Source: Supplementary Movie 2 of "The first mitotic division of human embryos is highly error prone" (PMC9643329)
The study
The authors film chromosomes in living human embryos during the first cell divisions after fertilisation. They use embryos from an egg-share-to-research programme (donated mature eggs fertilised by sperm injection, each with two pronuclei) and embryos deselected during fertility treatment.

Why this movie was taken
It is one of the egg-share examples of the first mitosis (embryo 3371i). No gene was altered; the zona pellucida was removed and 2 µM SiR-DNA, a far-red fluorescent DNA dye, was added. There is a single panel showing the dye signal, with DNA dark on a grey background. Polar bodies also stain with this dye in the paper's figures. It was imaged on a spinning disk confocal microscope with a ×40 objective, 60 optical sections 1.5 µm apart; the matching figure shows maximum intensity projections. Images were taken every 15 min. The printed clock (hours:minutes) runs from 02:00 to 05:00 over 13 frames; its zero point is not stated for the movie. No scale bar is visible; a human zygote is about 115 µm across.

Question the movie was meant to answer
How do the chromosomes of a normally fertilised human embryo move and become distributed during its first mitosis, and when?

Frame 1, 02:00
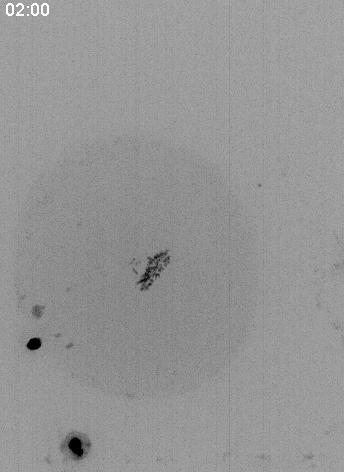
This human zygote is in its first mitosis, with its chromosomes condensed and gathering at a spindle equator that the dye cannot show. No pronuclei remain, so both pronuclear envelopes have already broken down. SiR-DNA marks an elongated band of separate, rod-like chromosomes near the centre of the cell, tiny against the cytoplasm around it.

A few chromosomes lie off one side of the band, toward the nearer polar body. I read this as late prometaphase, with these chromosomes probably still to be brought onto the plate, though a tilted plate in projection could exaggerate the gap.

The two strongly stained bodies, one by the cell margin and one outside with a paler halo, are probably polar bodies, the discarded products of meiosis. The fainter patches near the first are uncertain; they could be DNA fragments or dye background.

Normally, spindle microtubules capture the kinetochores of the maternal and paternal chromosomes and align them. The spindle checkpoint should delay anaphase until attachment is complete, then sister chromatids part to opposite poles. In other work, human embryos often missegregate chromosomes in early divisions. The experiment asks whether these stragglers join the plate before anaphase and whether both daughters receive a complete set.

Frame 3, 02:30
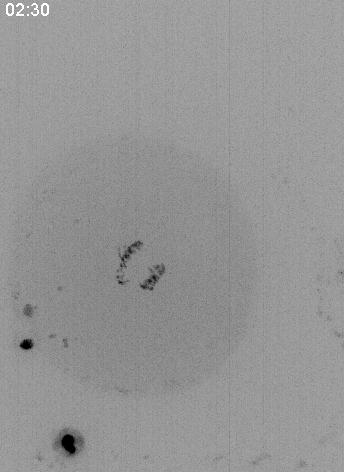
The zygote has entered anaphase, but its chromosomes do not part cleanly in two. At 02:15 the band became a broader, paler, speckled array, which I read as a tilted plate or sister chromatids just beginning to separate. By 02:30 a compact set faces a longer, curved one about 16 µm away, taking the zygote as 115 µm wide, across a gap that looks clear. Underneath, APC/C has probably triggered separase to cut cohesin, letting spindle microtubules pull the sisters apart.

The curved set bends, at its end nearer the polar body, into a looser cluster holding roughly a tenth of the chromosome signal. It lies about 13 µm from the rest of that set and 15 µm from the compact one, so the three groups form a rough triangle. That suggests a third spindle pole, though late-parting chromosomes at the plate's edge could look similar. With tubulin labelled, 5 of 31 human zygotes segregated chromosomes to more than two poles (PMC11199590).

The stragglers, about 4–5% of the signal at 02:00, still lay outside the array at 02:15. A thin spur now sits on the outer face of the curved set where they were, so some probably joined it without reaching the plate. If both sisters of any went there, that daughter would gain a chromosome. The cell is still round, with no visible furrow.

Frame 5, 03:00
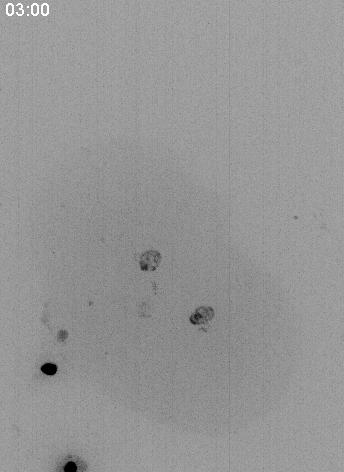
The zygote passes through anaphase into telophase with its chromosomes in three groups rather than two. At 02:45 the cluster at the end of the curved set stands alone with about a tenth of the chromosome signal, 16 µm from one main set and 18 µm from the other; a piece of about 3% lies beside the second set. The cluster sits to the side of the division axis, toward the polar body, not between the main sets as a simple laggard would. This fits segregation toward a weak third pole. Allowing for drift, though, it barely moved while the main sets drew away, so poor attachment at the plate's edge remains possible.

The main sets went from about 16 to 21 to 35 µm apart, faster in the second step, which suggests spindle elongation. By 03:00 each is a rounded, paler, textured nucleus about 10 µm wide, consistent with chromatin decondensing as the envelope rebuilds. The third group is now two faint, speckled patches, one trailing a main nucleus and one farther to the side. They may form a small extra nucleus or micronuclei.

At 02:45 the spur still lies on the outer face of the main set where the stragglers had been. The third group also holds about twice their signal, so it is unlikely to be only those chromosomes. The cell has lengthened along the division axis, with an indentation on the side away from the polar body, probably an early furrow.

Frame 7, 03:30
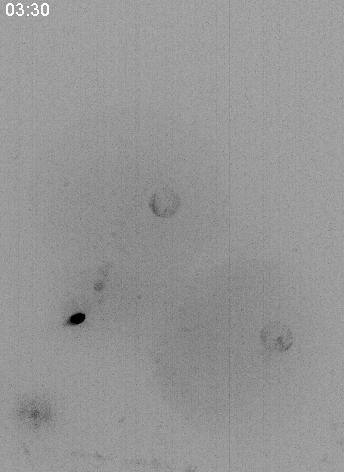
The zygote is cleaving, with each main nucleus going to its own daughter, but the cytoplasm does not divide as two simple halves. At 03:15 the furrow cuts deeply on the side away from the polar body and only shallowly on the other. By 03:30 two rounded daughters lie side by side, with a third, narrower arm of cytoplasm between them reaching toward the polar body, the side where the third chromosome group lay. An actomyosin ring probably drove the constriction, and a third spindle region could have set an extra furrow. The dye cannot show whether the arm is a separate cell, a bridge or part of one daughter.

The nuclei moved from about 36 to 61 to 83 µm apart, probably through continued spindle elongation, then rounding of the daughters. They swelled from about 10 to 15 µm, roughly threefold in volume, leaving a thin chromatin rim around a pale, sparsely textured interior. This fits nuclear import and decondensation. The polar body stays strongly stained, which argues against large dye loss, though its core is at the display's limit.

The trailing patches are gone by 03:15, and the small piece beside the other nucleus by 03:30. An extra nucleus or micronucleus is therefore unconfirmed: this chromatin may have decondensed below detection, joined a nucleus or left the imaged depth.

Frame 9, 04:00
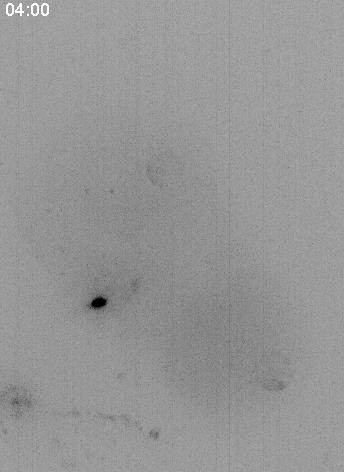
The two nucleated daughters are settling into early interphase, their nuclei still swelling and their chromatin spreading out. Each nucleus grows from about 15 to 18 µm, nearly doubling in volume if spherical, while its SiR-DNA fades to a faint arc or cap. Nuclear import and decondensation probably thin the same DNA through a larger space; nuclei drifting partly out of the imaged depth could add to the fading. The strongly stained polar body argues only weakly against dye loss, because its core is at the display's limit.

The nuclei go from about 83 to 100 to 109 µm apart, slowing, and the one farther from the polar body now lies near its cell's outer margin. With cleavage already seen, microtubule-driven positioning or reshaping of the daughters is likelier than anaphase spindle force. The third arm of cytoplasm persists beside the polar body, with no nucleus visible in it.

Small specks lie in the other daughter's cytoplasm, one apparently moving with the nucleus; I cannot tell lost chromatin from background. The haloed outer body almost vanishes at 03:45 and returns, so the earlier loss of the trailing patches need not mean that chromatin decondensed or joined a nucleus.

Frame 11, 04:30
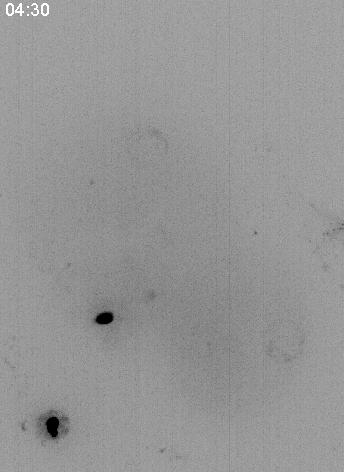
The two nucleated daughters remain in interphase, and the swelling of their nuclei seems nearly over. The nuclei are about 19–20 µm across, only slightly larger than before, and roughly 115 µm apart, a gain no bigger than my measuring error on such faint outlines. Swelling and separation have therefore probably levelled off, with each nucleus settled toward the outer side of its cell. Denser cytoplasm runs from beside the polar body to the inner part of the other daughter, either a third cell lying across it or overlapping daughters in projection.

SiR-DNA now traces thin, beaded rims around nearly blank interiors, most clearly in the nucleus that showed a cap at 04:00. Its chromatin may have spread along the envelope, or the nucleus may have rotated, since the stronger arc also shifts in its sister. Residual chromatin at the envelope, probably lamina-bound, would stay visible longest as the rest decondenses.

One speck persists in the cytoplasm of the daughter with the centrally set nucleus at 04:00, but it has no nucleus-like rim, so a micronucleus remains unproven. The haloed outer body returns intensely stained, supporting movement through the imaged depth; it says nothing about chromosome fate.

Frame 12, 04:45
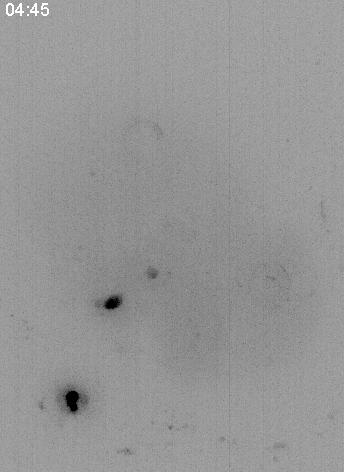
The nucleated daughters remain in interphase, but the embryo shifts and begins to show a third outline. The nucleus farther from the polar body moves about 28 µm with the haze of its cytoplasm, so that daughter has probably rolled or tilted, easy without a zona. A denser lobe, lying between it and the polar body, is now set off from it by a shallow notch, so the zygote may have cleaved into three, although a fold or a large fragment is possible. Projected separation of the two main nuclei falls from about 115 to 95 µm, so my idea that they had settled into place was premature.

The nucleus nearer the polar body still spans about 19 µm, supporting an end to swelling. SiR-DNA shows only partial arcs of chromatin, probably at the envelope, plus a short strand in the displaced nucleus. Above the denser lobe lies a very faint, nucleus-sized patch, barely beyond the background, which could be a third nucleus.

The 5–6 µm body near the cleft has sharpened again. It can be followed from 02:00, before the chromosomes parted, when it already lay beside the polar body, so it is not a micronucleus from this division. It is probably polar body material or a DNA fragment, changing with depth.

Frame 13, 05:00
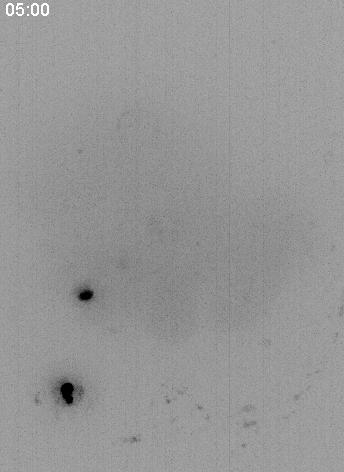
The embryo ends the movie in interphase, with no condensed chromosomes, and probably in three parts rather than two. The denser lobe and the lobe of the displaced daughter are now divided by a deep notch, beside the large daughter nearer the polar body. A faint, speckled patch about 16–17 µm across lies where the denser lobe meets that large daughter. It was already suspected at 04:45, when both main nuclei were visible elsewhere, so it is probably a third nucleus. It may hold the chromosomes of the third group, but its origin was not followed, and projection cannot say which cell contains it.

SiR-DNA shows only a partial arc of chromatin in the main nucleus nearer the polar body, and the sister nucleus can no longer be traced reliably. It has probably tilted out of the imaged depth or become too diffuse to detect; entry into mitosis should have made its DNA more conspicuous.

The embryo is still shifting: the polar body moves about 13 µm, and the upper nucleus, a cytoplasmic speck and the third patch move in broadly the same direction. This favours whole-embryo drift or rolling over active nuclear transport. The small body near the cleft travels with the polar body, as it has since 02:00.

The movie thus shows chromosomes parting in three groups, then uneven cleavage, but not the exact chromosome content of any daughter.

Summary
At mitosis, spindle microtubules should align the zygote's maternal and paternal chromosomes and part their sister chromatids to two poles, so that each daughter rebuilds a complete nucleus. SiR-DNA shows only the DNA. At 02:00 the chromosomes formed a band with about 4–5% of the signal off one side, probably in late prometaphase. The array broadened at 02:15. By 02:30 the chromosomes had parted in a rough triangle: two main sets and, toward the polar body, a smaller cluster. At 02:45 that cluster stood alone with about a tenth of the signal, and a small piece lay beside one main set. By 03:00 the main sets were rounding into telophase nuclei about 35 µm apart, and the third group was two faint patches. A lopsided furrow cut in by 03:15; at 03:30 two rounded daughters had a third arm of cytoplasm between them. The main nuclei swelled from about 10 to 19–20 µm by 04:30 as their chromatin faded to thin rims, probably through decondensation and nuclear import. When the embryo rolled at 04:45–05:00, a third cytoplasmic lobe and a faint, nucleus-sized patch became visible. No condensed chromosomes were seen by 05:00.

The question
The movie answers this in good part. The chromosomes congregate at 02:00, separate between 02:00 and 02:30, move apart by 02:45–03:00 and enter daughters by 03:30, within 15-minute sampling. They are distributed unequally, in two large groups and one small one, most simply explained by multipolar segregation. This occurs in other human zygotes: with spindles labelled, 5 of 31 segregated to more than two poles, and only one of those five cleaved directly into three or more cells (PMC11199590). The early stragglers probably joined one main set, whose outer face kept a spur where they had been. The movie cannot show spindle poles, chromosome counts or which daughter holds the third group. Pronuclear breakdown precedes it, one embryo cannot establish what is typical, and SiR-DNA with imaging light can itself disturb anaphase in human cell lines (PMC10509460).

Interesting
First, the third group lay to the side of the division axis, not between the main sets. A third spindle pole could have collected it, or poorly attached chromosomes at the plate's edge could have been left while the others moved. I favour a third pole with moderate confidence. Imaging tubulin and a centrosome marker every 1–2 minutes would test it.

Second, the cytoplasm formed a third arm on the side of the third group, then a third lobe and a possible third nucleus. The zygote may have divided directly into three cells, which in other human embryos goes with extensive chromosome loss (PMC5575028). Confidence in three outlines is moderate, and in a third nucleus holding the missing group low to moderate. A membrane and lamin label in 3D, then sequencing of each separated cell, would settle it.

Third, chromosomes lay off the band no more than 30 minutes before clear separation. Anaphase may have begun before alignment was complete, perhaps under a permissive checkpoint; the checkpoint is inefficient in early mouse embryos (PMC10965688). Confidence is low to moderate, because projection or rapid late alignment could mislead. Imaging kinetochores and Mad1 would show whether unattached chromosomes were still signalling.

